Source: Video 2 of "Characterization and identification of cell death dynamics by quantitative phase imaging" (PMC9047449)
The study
The authors use label-free quantitative phase imaging (diffraction phase microscopy) to follow single hTERT-RPE-1 cells (human retinal pigment epithelium) and measure how shape and intracellular mass distribution change in apoptotic, necrotic and normal cells. Death is induced with 600-700 µM hydrogen peroxide.

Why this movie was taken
It is an example of one cell, cropped from its surroundings, with its measured features. Upper right: phase map, colour bar 0 to 4.5 rad; phase reflects dry mass integrated over cell thickness. Below: a grey image of the same cell (not explained; probably the same phase data). Left: plots over time of cell area, mean of central phase, fried-egg score (central region area/cell area), circularity and nuclear edge score (phase gradient at a detected nuclear boundary). By the last frame, shaded fitting windows and small fluorescence images appear: Caspase-3/7 (green, caspase activity) and EthD-III (red, DNA dye for dead cells). Images every 6 min, clock 0.0 to 2.4 h. Scale bar 9.6 µm.

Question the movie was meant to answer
Do the cell's shape and phase distribution change over time, and if so how and when?

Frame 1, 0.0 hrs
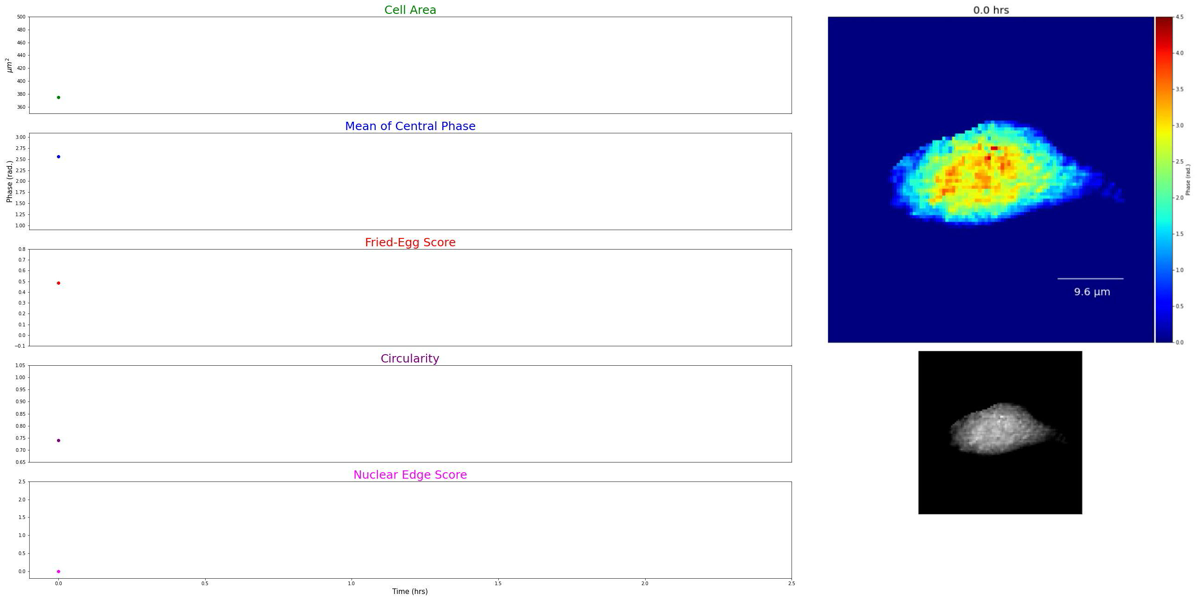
The retinal pigment epithelial cell is still attached and elongated, with its dry mass heaped in a broad central mound that thins toward the margin and into a tapered process at one end. An adherent RPE-1 cell holds this kind of shape because actomyosin tension pulls against integrin adhesions, while ion pumps and an intact membrane control its volume and retain its proteins. Phase integrates that dry mass through the cell's thickness, so it can rise when the cell rounds up and fall when the cell flattens or leaks.

Hydrogen peroxide oxidizes lipids, proteins and DNA and drains ATP. In other work, cells with enough ATP to run caspases shrink and bleb, whereas cells whose pumps and membrane fail swell and lose their contents. The movie asks which course, if either, this cell takes; its treatment and the time since any peroxide was added are not stated.

At time zero it covers about 375 µm², with central phase near 2.6 rad and circularity about 0.74. That area is no sign of retraction, since the study's dye-negative example cell covers only about 320 µm². The central region fills about half the cell, and the nuclear edge score is zero, as it also is throughout in that dye-negative cell. In living RPE cells the nucleoplasm is slightly less dense than the cytoplasm (PMC7732746), so a healthy nucleus need not stand out in phase. Nothing yet reports caspase activity or membrane rupture.

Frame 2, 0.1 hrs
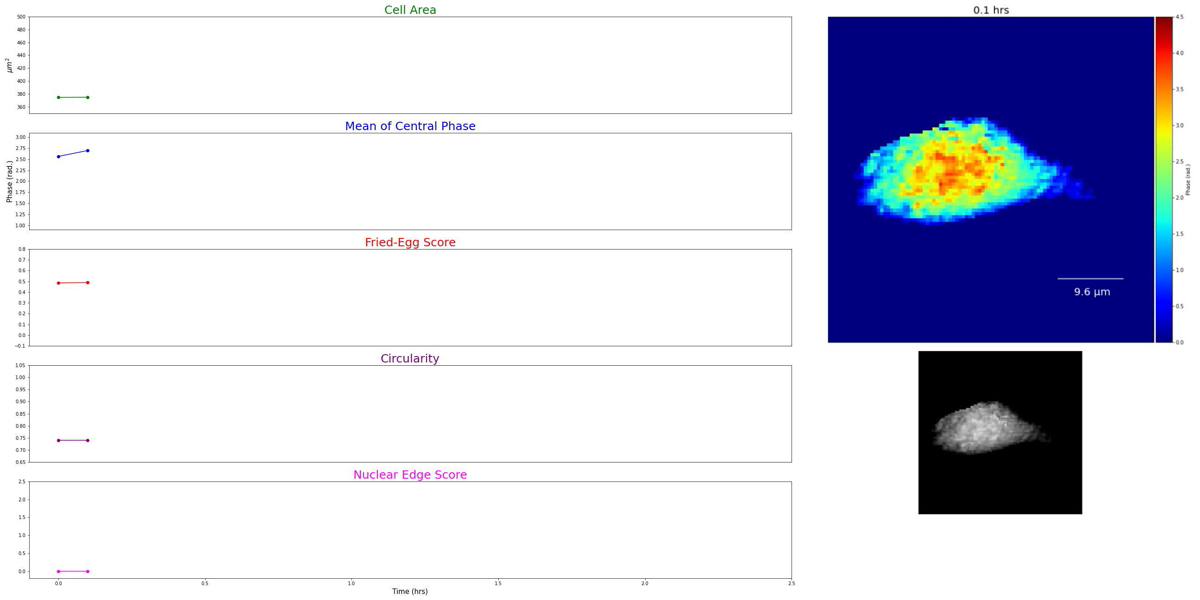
The cell is holding its attached, elongated shape and shows no real change in how its mass is arranged. Mean central phase rises from roughly 2.55 to 2.7 rad, but the thin margin gains as much as the thick centre, about 0.2 rad each. Mass drawn inward would dim the margin while it brightened the centre. A near-uniform step is better explained by a small shift in the phase background than by contraction or growth within 6 minutes.

Area (about 375 µm²), circularity and fried-egg score are essentially flat, so the cell has neither rounded up nor spread. Central phase in the study's dye-negative cell changes by steps of similar size. The tapered process remains, and it moves together with the body, so the shift in position may be recentring of the crop rather than migration. The nuclear edge score stays at zero, and nothing yet points to shrinkage with blebbing or to loss of contents.

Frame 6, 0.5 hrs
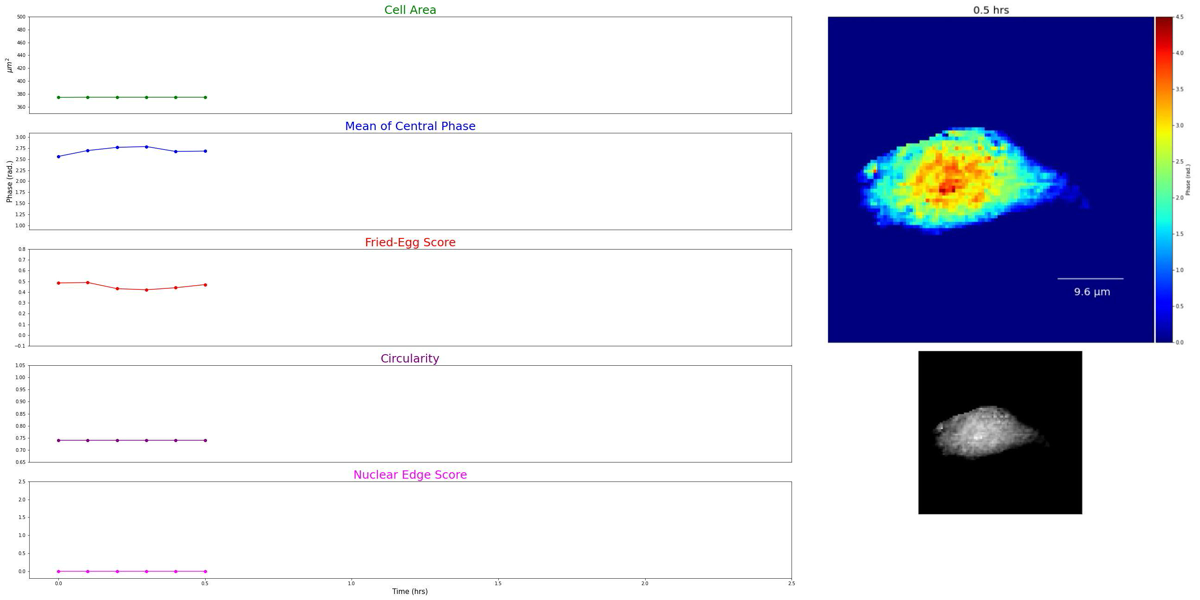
The cell is still attached and its membrane is holding its dry mass, with at most a slight, reversible shift of that mass toward the centre. Mean central phase climbs to about 2.8 rad by 0.3 h and then eases to about 2.7, while the fried-egg score dips from 0.49 to 0.42 and recovers to 0.47. Between 0.1 and 0.3 h the margin thins by 0.1–0.2 rad as the densest centre gains slightly, and by 0.5 h this has reversed. Brief packing of organelles and cytoplasm would fit, but the study's dye-negative cell fluctuates as much, and phase summed over the whole cell stays within a few per cent.

One off-centre patch keeps building, reaching about 4 rad or more by 0.5 h. It could be clustered perinuclear organelles, a nucleolus or a locally thicker cell body; phase cannot separate them. A small dense spot also appears from 0.3 h at the margin opposite the process, perhaps a ruffle, an early bleb or an edge artefact.

Area and circularity stay identical although the margin shifts slightly, so those values may be held or smoothed. Neither death course has declared itself.

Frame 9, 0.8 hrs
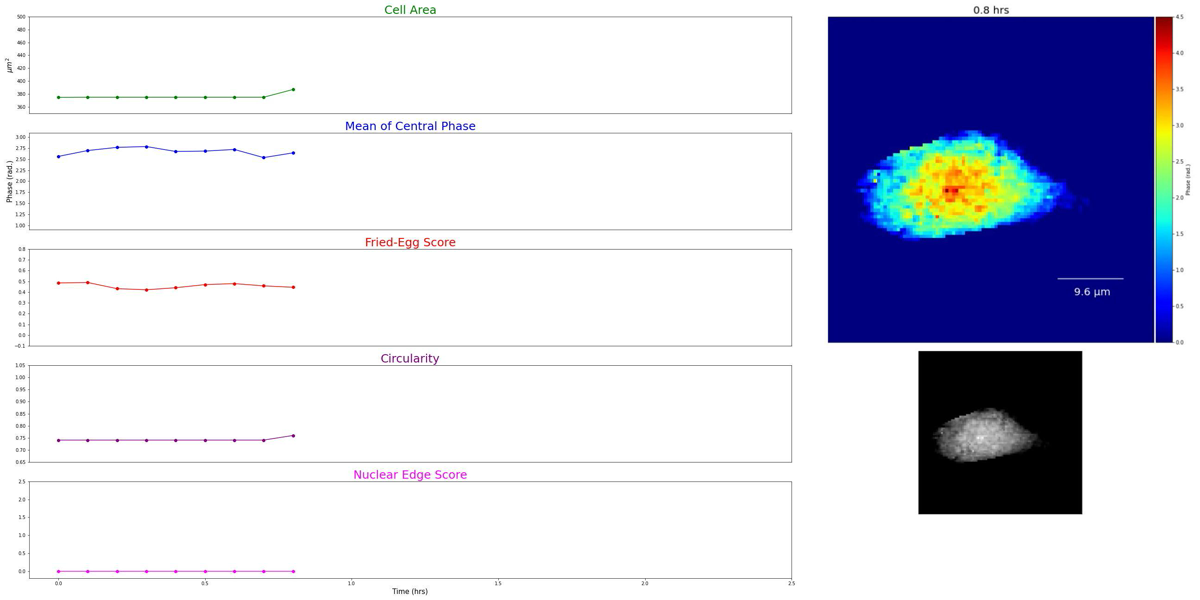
The cell still holds most of its dry mass, but it may be starting to relax into a broader, rounder shape. Area rises about 3% to roughly 387 µm² and circularity from 0.74 to 0.76, while the thin end of the process becomes fainter and broken. Loss of adhesion or tension at that tip, slight spreading of the body, or early water entry could each contribute. Because area had been flat through 0.7 h and its values may be smoothed, this one step cannot time the onset.

Central phase falls to about 2.55 rad at 0.7 h and partly recovers to 2.65, and fried-egg score slips from 0.48 to 0.45. That is no larger than earlier fluctuations, so it does not show leakage. The dense central patch persists but has stopped building, which weakens the idea of progressive inward packing. The marginal spot I called a possible bleb flickers between frames, so it is more likely an edge artefact. The nuclear edge score remains zero.

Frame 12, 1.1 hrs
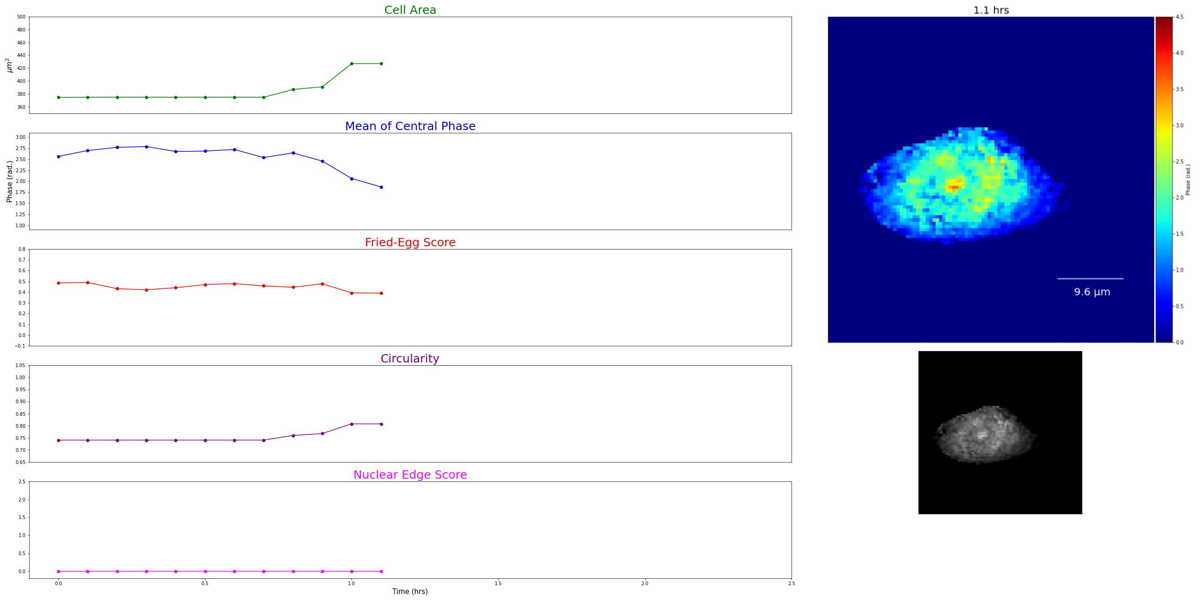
The cell is now probably losing soluble dry mass while it spreads or swells outward. Between 0.9 and 1.0 h its area jumps from about 391 to 427 µm² and circularity from 0.77 to 0.81, while central phase drops from roughly 2.45 to 2.05 rad. Phase then falls to about 1.87 at 1.1 h with area flat.

The broadening alone does not separate the death courses: a caspase-positive cell in the same study also broadens, by about a third. Loss of mass is more telling. Phase summed over the whole cell falls by about a quarter from 0.9 to 1.1 h, so mass has not simply moved outward. In the first step the thick centre loses about 0.5 rad while the margin barely changes, as spreading plus loss of contents would give; a plasma membrane leaky to cytosolic proteins is the likeliest cause. In the second step every region loses about 0.2 rad, so a shift in phase background may contribute. No dye signal yet confirms rupture.

A compact central spot stays near 3–3.5 rad at the site of the earlier dense patch as its surroundings thin. It is probably insoluble or bound material, perhaps a nucleolus, the densest of these compartments in living RPE cells (PMC7732746). The nuclear edge score is still zero.

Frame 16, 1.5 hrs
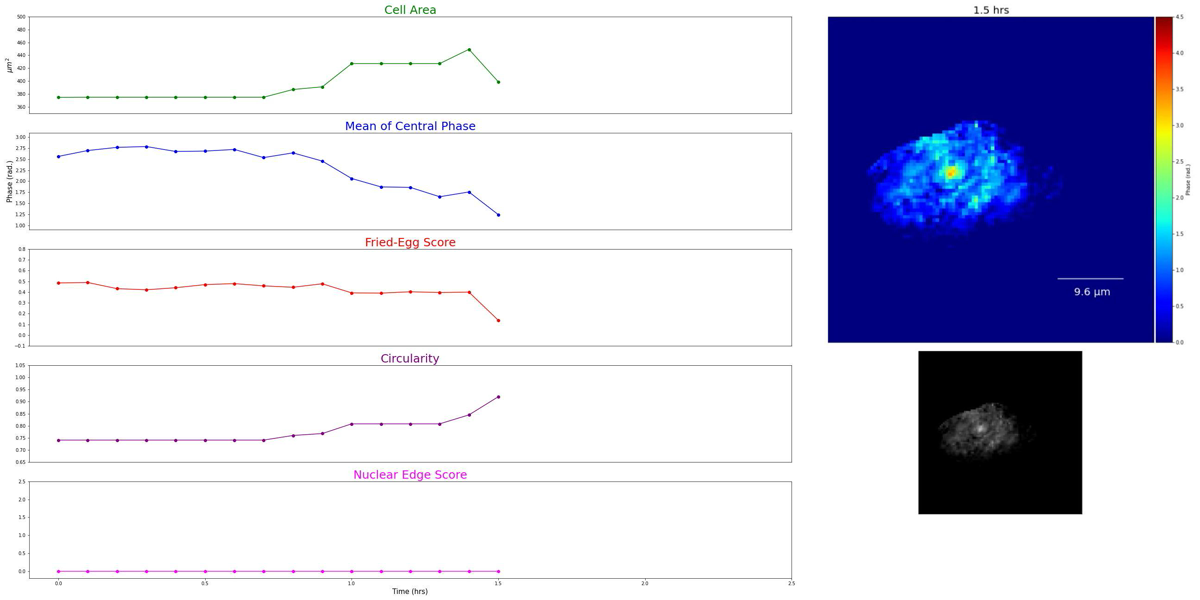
The cell probably lost a second, sharper portion of its soluble dry mass, consistent with a failing membrane in necrosis. After the earlier fall, central phase nearly plateaus, between about 1.65 and 1.87 rad through 1.4 h, then drops from 1.75 to 1.24 rad in one 6-minute step, and phase summed over the whole cell halves. Thick regions lose 0.7–1.0 rad and the thin margin about 0.4, so most of the drop scales with local content, as leakage through a larger membrane breach would; a background shift could add a few tenths. The study's caspase-positive cell behaves differently: its cytoplasm also thins, but its nucleus condenses into a dense, sharply bounded disc and the cell keeps over three-quarters of its summed phase.

The cell probably has not contracted: area rises to about 449 µm² at 1.4 h, then reads 398, but faint remnants persist beyond the new edge. The thinned margin has likely fallen below detection, so circularity near 0.92 need not mean true rounding. Fried-egg score falls from 0.40 to 0.13 as little dense centre remains.

The compact spot stays near 3 rad, supporting bound material such as a nucleolus. The nuclear edge score is still zero, so no condensed nucleus stands out.

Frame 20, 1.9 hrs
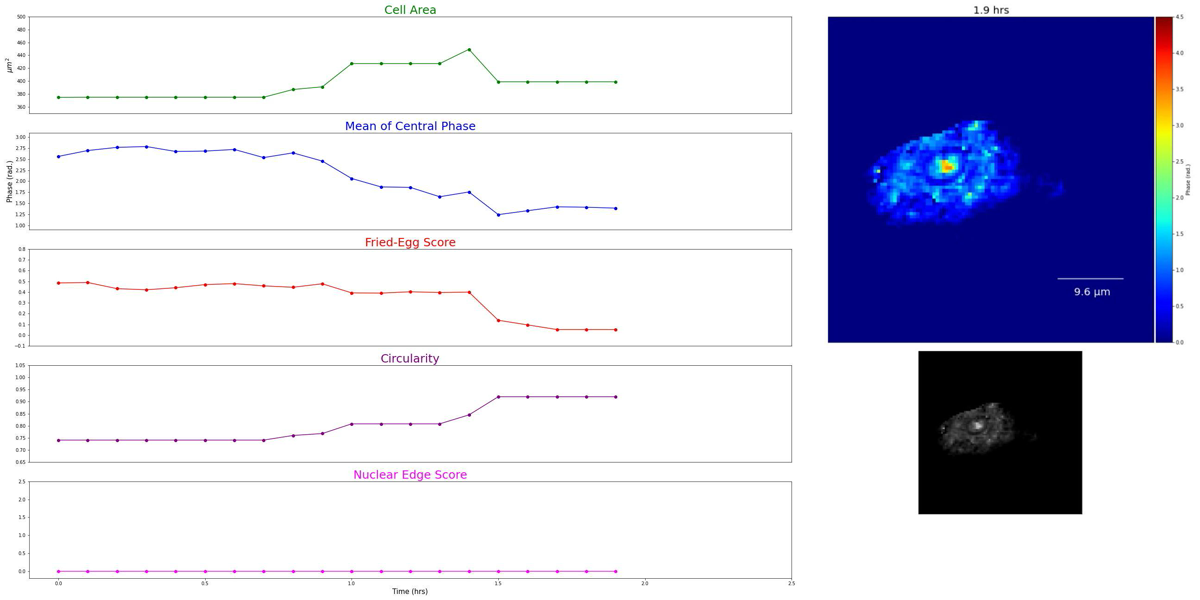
The cell has probably finished most of its leakage and now persists as a depleted shell of bound material: cytoskeleton, organelles and nuclear remnants. Once a membrane is open to proteins, little osmotic force remains to swell the cell. Its cytoplasm stays near 0.5–1.5 rad, and phase summed over the cell holds at about a third of its value before 0.9 h. That lack of recovery makes a transient phase-background shift a poor explanation for the drop at 1.5 h. A lasting shift is still possible.

Central phase edges up from 1.24 to about 1.4 rad by 1.7 h and levels off, but the cell is probably not regaining mass. Fried-egg score falls from 0.13 to 0.05 over the same steps, so the mean increasingly samples only the densest remnants.

The compact body, about 2 µm across, persists at much the strength it had before the drop, peaking near 3.5 rad, which fits material that cannot leak out. Its size and density suit a nucleolus. The dim ring around it is only about 5 µm across, too narrow for the nucleoplasm of a whole RPE-1 nucleus, so it is more likely diffraction or a local gap. The nuclear edge score remains zero. Flat area and circularity may be held values.

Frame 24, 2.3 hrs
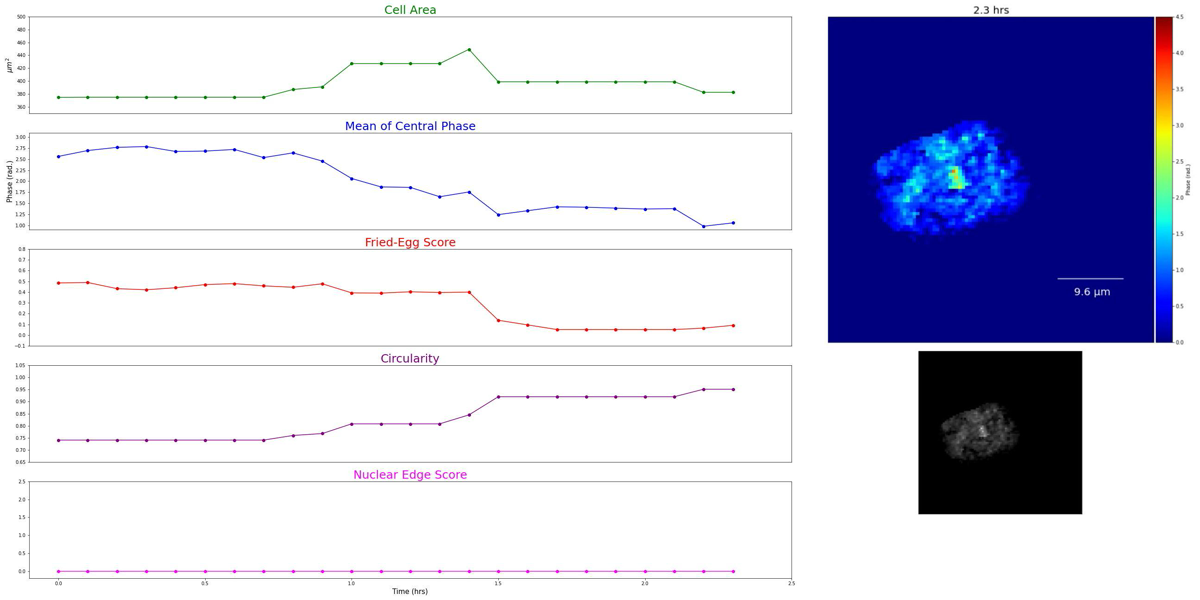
The dead-looking shell holds steady until 2.1 h, then its remaining material rearranges, tilts or goes out of focus in one step. Central phase stays near 1.37 rad, falls to about 0.98 at 2.2 h and reads 1.06 at 2.3 h. Phase summed over the whole cell hardly changes, and the surrounding cytoplasm still lies mostly near 0.5–1.5 rad, so this is not another leak: the remaining mass is spread differently, not lost.

The compact body dims by about a quarter at 2.2 h, becomes elongated to roughly 3.5 µm, and loses its dim ring. The texture of the whole remnant changes at the same step, far more than between earlier neighbouring frames. Bound protein may have loosened, or the remnant may have tilted or settled as its adhesions failed. Because body, ring and texture changed together, a focus shift is a serious alternative, and the change therefore says little about what the body is.

Area falls from 398 to 383 µm² and circularity rises to 0.95 as the faint process remnant disappears, so this is probably loss of the thin edge rather than active contraction. Necrosis remains the better fit, but no dye has yet confirmed it.

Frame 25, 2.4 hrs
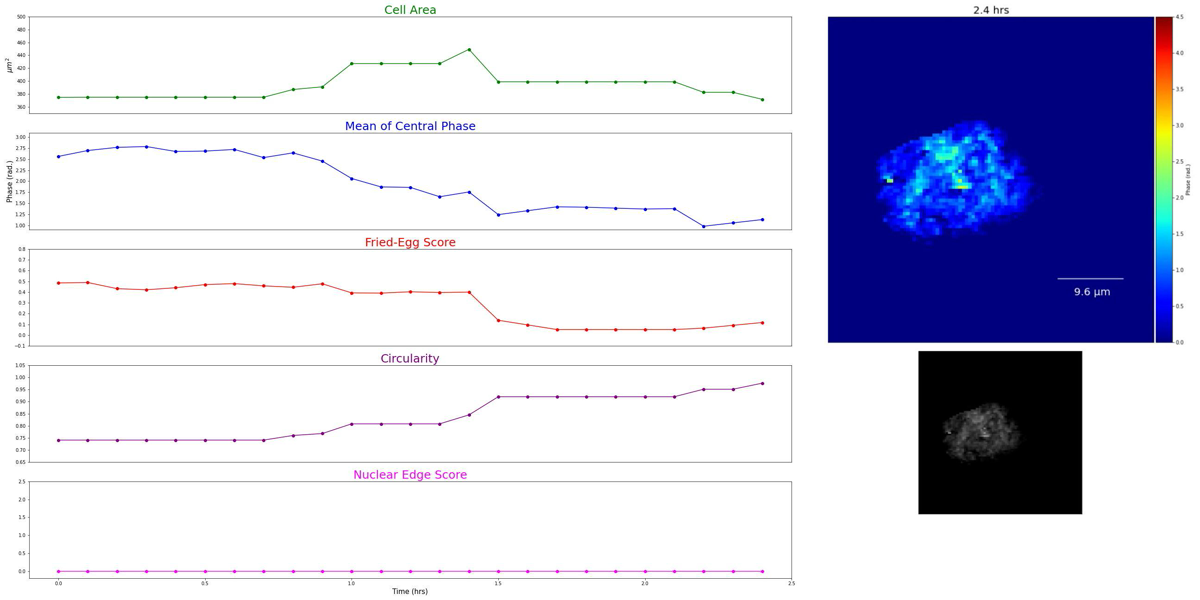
The cell remains a depleted shell, and its compact central body is now almost gone. What was an elongated block averaging about 2.3 rad is reduced to a thin bar and a few isolated dense points. Bound protein may be dispersing, but a nucleolus would be unlikely to fade this fast. The remnants are sharp-edged and sit beside very low values, so phase-unwrapping errors or a change of focus probably contribute now. They do not explain away the compact body itself, which kept its place and strength from 1.1 to 2.1 h, so a nucleolus remains possible. The dense point at the margin opposite the process is the same flickering spot seen there since 0.3 h, again probably an edge artefact.

Central phase creeps from 1.06 to about 1.13 rad and fried-egg score from 0.09 to 0.12, while phase summed over the cell does not change. The cell has nothing left to refill itself, and it is not regaining mass. Measured area falls to about 371 µm² and circularity rises to 0.98, but the visible remnant does not shrink, so these probably reflect how the faint edge is drawn. With less than half the original central phase, the cell has not recovered its shape.

Stepwise mass loss, a lasting low-phase remnant and a zero nuclear edge score, with no condensed nucleus standing out, still favour necrosis; no dye result is shown yet.

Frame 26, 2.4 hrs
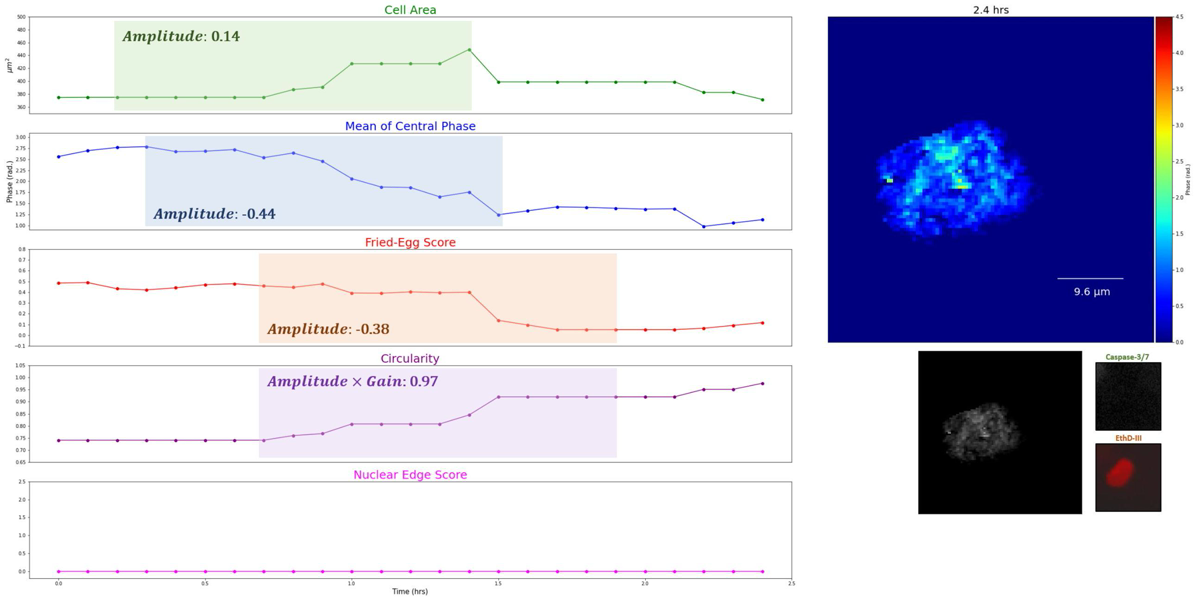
The cell died with an open plasma membrane and no detectable caspase-3/7 activity, which supports the necrotic reading. No time passes in this frame; the phase map is unchanged, and dye images are added. EthD-III, a DNA dye that intact membranes exclude, fills one smooth oval nucleus, while the caspase channel shows only background. In the study's caspase-positive cell the caspase channel does show a nuclear spot and EthD-III fills a small round nucleus, as expected when apoptosis ends in secondary rupture. Peroxide-treated ARPE-19 cells also die without cleaved caspase-3 and admit a DNA dye from about 1 h (PMC3877549). The dyes cannot separate peroxide necrosis from other caspase-independent deaths, and the time of staining is not given, so they do not time the rupture.

The zero nuclear edge score fits this uncondensed nucleus. The score is zero in the dye-negative cell too and rises only in the caspase-positive cell, where a condensed nucleus stands out from thinned cytoplasm, so zero never meant that the nucleus was lost.

The fitted windows capture the area rise (0.2–1.4 h, amplitude 0.14), the central-phase fall (0.3–1.5 h, −0.44), and the fried-egg decline (−0.38) with rising circularity (0.7–1.9 h). Their starts are not onsets; the clear changes begin near 0.8–1.0 h.

